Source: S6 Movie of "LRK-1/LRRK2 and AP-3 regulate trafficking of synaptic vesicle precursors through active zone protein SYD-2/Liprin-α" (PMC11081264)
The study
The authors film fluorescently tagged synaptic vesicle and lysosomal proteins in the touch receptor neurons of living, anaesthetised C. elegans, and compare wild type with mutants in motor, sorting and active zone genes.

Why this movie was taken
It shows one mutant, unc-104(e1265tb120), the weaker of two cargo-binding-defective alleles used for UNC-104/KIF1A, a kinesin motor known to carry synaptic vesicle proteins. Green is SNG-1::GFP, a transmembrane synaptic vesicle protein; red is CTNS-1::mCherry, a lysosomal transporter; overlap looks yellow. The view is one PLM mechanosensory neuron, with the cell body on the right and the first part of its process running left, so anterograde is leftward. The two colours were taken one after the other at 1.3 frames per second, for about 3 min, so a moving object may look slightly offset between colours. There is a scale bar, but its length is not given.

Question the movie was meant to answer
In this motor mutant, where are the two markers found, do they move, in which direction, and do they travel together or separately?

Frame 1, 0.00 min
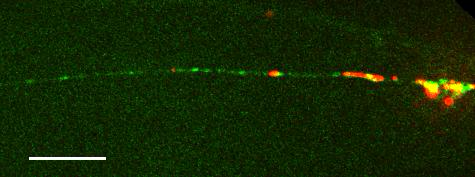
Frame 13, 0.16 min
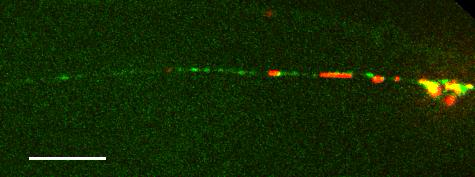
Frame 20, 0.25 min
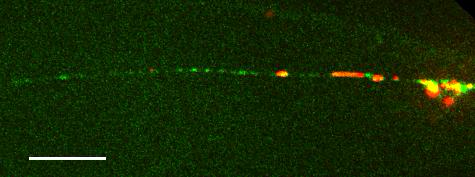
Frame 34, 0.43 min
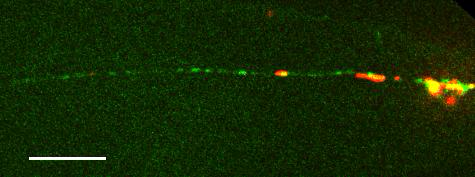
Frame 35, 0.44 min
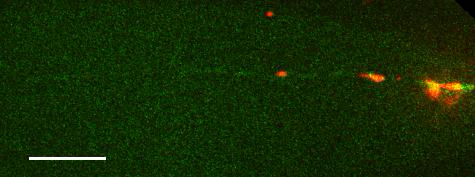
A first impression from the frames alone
CTNS-1 carriers repeatedly pause or reverse at sites of stationary SNG-1. Seen: several different CTNS-1 carriers slow, hover or turn at the same few places. Both faint somaward carriers stop for roughly 10 s or more in the same SNG-1-rich stretch (about 1.28-1.45 and 1.88-2.13 min), and the first outbound spot starts slowly at its edge. The former mixed body wavers around one SNG-1 punctum for about the first minute. A different outbound carrier then halts and turns beside that same punctum at 2.74-2.91 min. The round body never leaves its own SNG-1 punctum. The notes treat these overlaps as chance crossings, but the sites may be shared traffic nodes. Established: microtubule ends, actin-rich patches and crowds of stationary vesicles can stall axonal cargo. Inference: stranded synaptic vesicle precursors in this mutant may mark, or create, obstacles for lysosomal carriers. Caution: SNG-1 puncta are dense, so some coincidence is expected.

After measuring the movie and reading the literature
Lysosome carriers pause, but not demonstrably at clusters
Five moving lysosomal carriers in one motor-mutant worm neuron do stop and turn, but only 5 of their 13 stopping places lie close to a stationary synaptic vesicle protein spot, about what random placement gives, although a weak tendency cannot be excluded.

The test this claim most needs, more unc-104 neurons with microtubule-end and actin markers, cannot be run: there is one mutant movie with five trackable CTNS-1 carriers. Within it, the claimed link to stationary SNG-1 did not pass.

What is seen: carriers really do stop and turn, at about the times given. Two somaward carriers, running at about 1.2 µm/s, wait 8.5 and 10.8 s in the SNG-1-rich middle stretch. Their waiting points are 19 px (about 2.5 µm) apart, one on a punctum, one in a trough. The mixed body wavers beside the punctum at x=281, and a later outbound carrier turns, hovers about 1 µm in front of it and then crosses.

What fails: 5 of 13 pause or turn sites lie within 3 px of an SNG-1 peak, against 3.8 when each is moved at random along its own carrier's path (p=0.31). Mean distance (p=0.41) and SNG-1 intensity (p=0.67) are also at chance, as are stretch-level enrichment, site reuse and distance to the next punctum ahead (p=0.18). Only 1 of 5 carriers slows where SNG-1 is brighter. About a third of the axon is within 3 px of some peak, so overlap is expected.

What speaks against my reading: carrier B stops exactly on a strong punctum, two carriers stop at x=299, and 7 of 25 encounters with strong puncta include a near-stop. In wild type, 38-42% of 64 pauses lie within 3 px of a peak against 27-28% by chance (p=0.01-0.055), but this weakens to p=0.06-0.14 with other settings and comes from one animal whose carriers can hold SNG-1 themselves. An effect of that size would be missed here: planted pauses give power 0.79-1.00 for a full effect but only 0.32-0.72 for one affecting half the stops.

Pausing is not special to the mutant. It is visible in 4 of 4 other movies opened and in the paper's wild-type kymographs. The passages and figures examined do not map pause sites.

The best reading is ordinary stop-and-go transport with chance overlap (about 70%); a weak general association, also in wild type, is possible (about 20%); strong mutant-specific obstacles are unlikely (about 5%). The cause of the stops is untested. Microtubule ends, where synaptic vesicle precursors pause in worm motor neurons, are one candidate. Obstruction by stationary cargo is already an established idea (review), so little would be new.

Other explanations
1. SNG-1 puncta weakly hold or mark stops of CTNS-1 carriers, in WT as well as mutant. For: WT, 38-42% of 64 pauses within 3 px against 27-28% (reloc p=0.01-0.055 at the base setting; shift p=0.03-0.06), strong peaks p=0.03. Against: falls to p=0.06-0.14 with a higher red threshold, a looser speed cut or whole-track exclusion; intensity p=0.07-0.38 and mean distance mostly p>0.1 (one shift value p<0.01 at thr30); 64 pauses come from 27-33 tracks in one animal; WT carriers can carry SNG-1. About 20%; it would not be specific to stranded precursors.
2. Strong, mutant-specific obstacles made of stranded precursors (the first reader's version). Against: power 0.79-1.00 for a full effect and none seen; no excess of pausing over WT. About 5%.
3. Microtubule ends or actin patches set the stops. Known for SVPs in worm motor neurons; unmarked here, so untested. Compatible with the best explanation and with rival 1, hence no separate share.
4. Co-carried SNG-1 makes body D look as if it sits on a punctum. Green is higher at D's sites during its stay than over the whole movie and a green track moves with it. Likely for D (about 85%), not for B, C or E.
5. Imaging artefact as the source of the pauses: under 5%.

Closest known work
Nearest opened: PMC6823667 (review, passages): states that stationary cargo can impede any moving cargo and that stalls rise in actin-rich regions. Same idea as the first reader's; differs in cargo pair and genotype. What would be left as new is only CTNS-1 carriers against SNG-1 puncta in unc-104, which this movie does not show.
PMC7873188 (passages): SVP pauses in C. elegans motor neurons occur mostly at microtubule tips; different cargo and neuron.
PMC11081264 (source, passages and figures): same cargo and neuron; pauses visible, locations not analysed.
PMC10662051 (search opening only): runs, pauses and reversals from opposing motors alone in a purified system.
Not openable: PMC13083050 (Sood et al. 2018, cargo crowding at actin-rich regions) and PMC4695265 (Che et al. 2016, cargos slow when crossing stationary organelles), known only from the review and reference lists.

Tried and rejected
Not supported in this movie: proximity to all or strong peaks, intensity, stretch-scale enrichment, site reuse, speed against SNG-1, small carriers only, merged sites, with F, next-peak-ahead.
Corrected on checking: (1) an argument that carrier E stopped on the wrong side of punctum 281 for an obstacle was withdrawn, since E had turned and the punctum then lay ahead. (2) The first S1 drift correction visibly jumped; a constrained redo strengthened the WT hint from p=0.025 to 0.010, so its robustness was tested and it proved setting-dependent.
The autotracker found only 4 tracks in the main movie and missed B, so the main result rests on guided tracks. S1 has its bright CTNS-1 end on the left against the caption, so direction in S1 was not used. Missing tests: more unc-104 neurons, microtubule-end and actin markers; none can be run here.

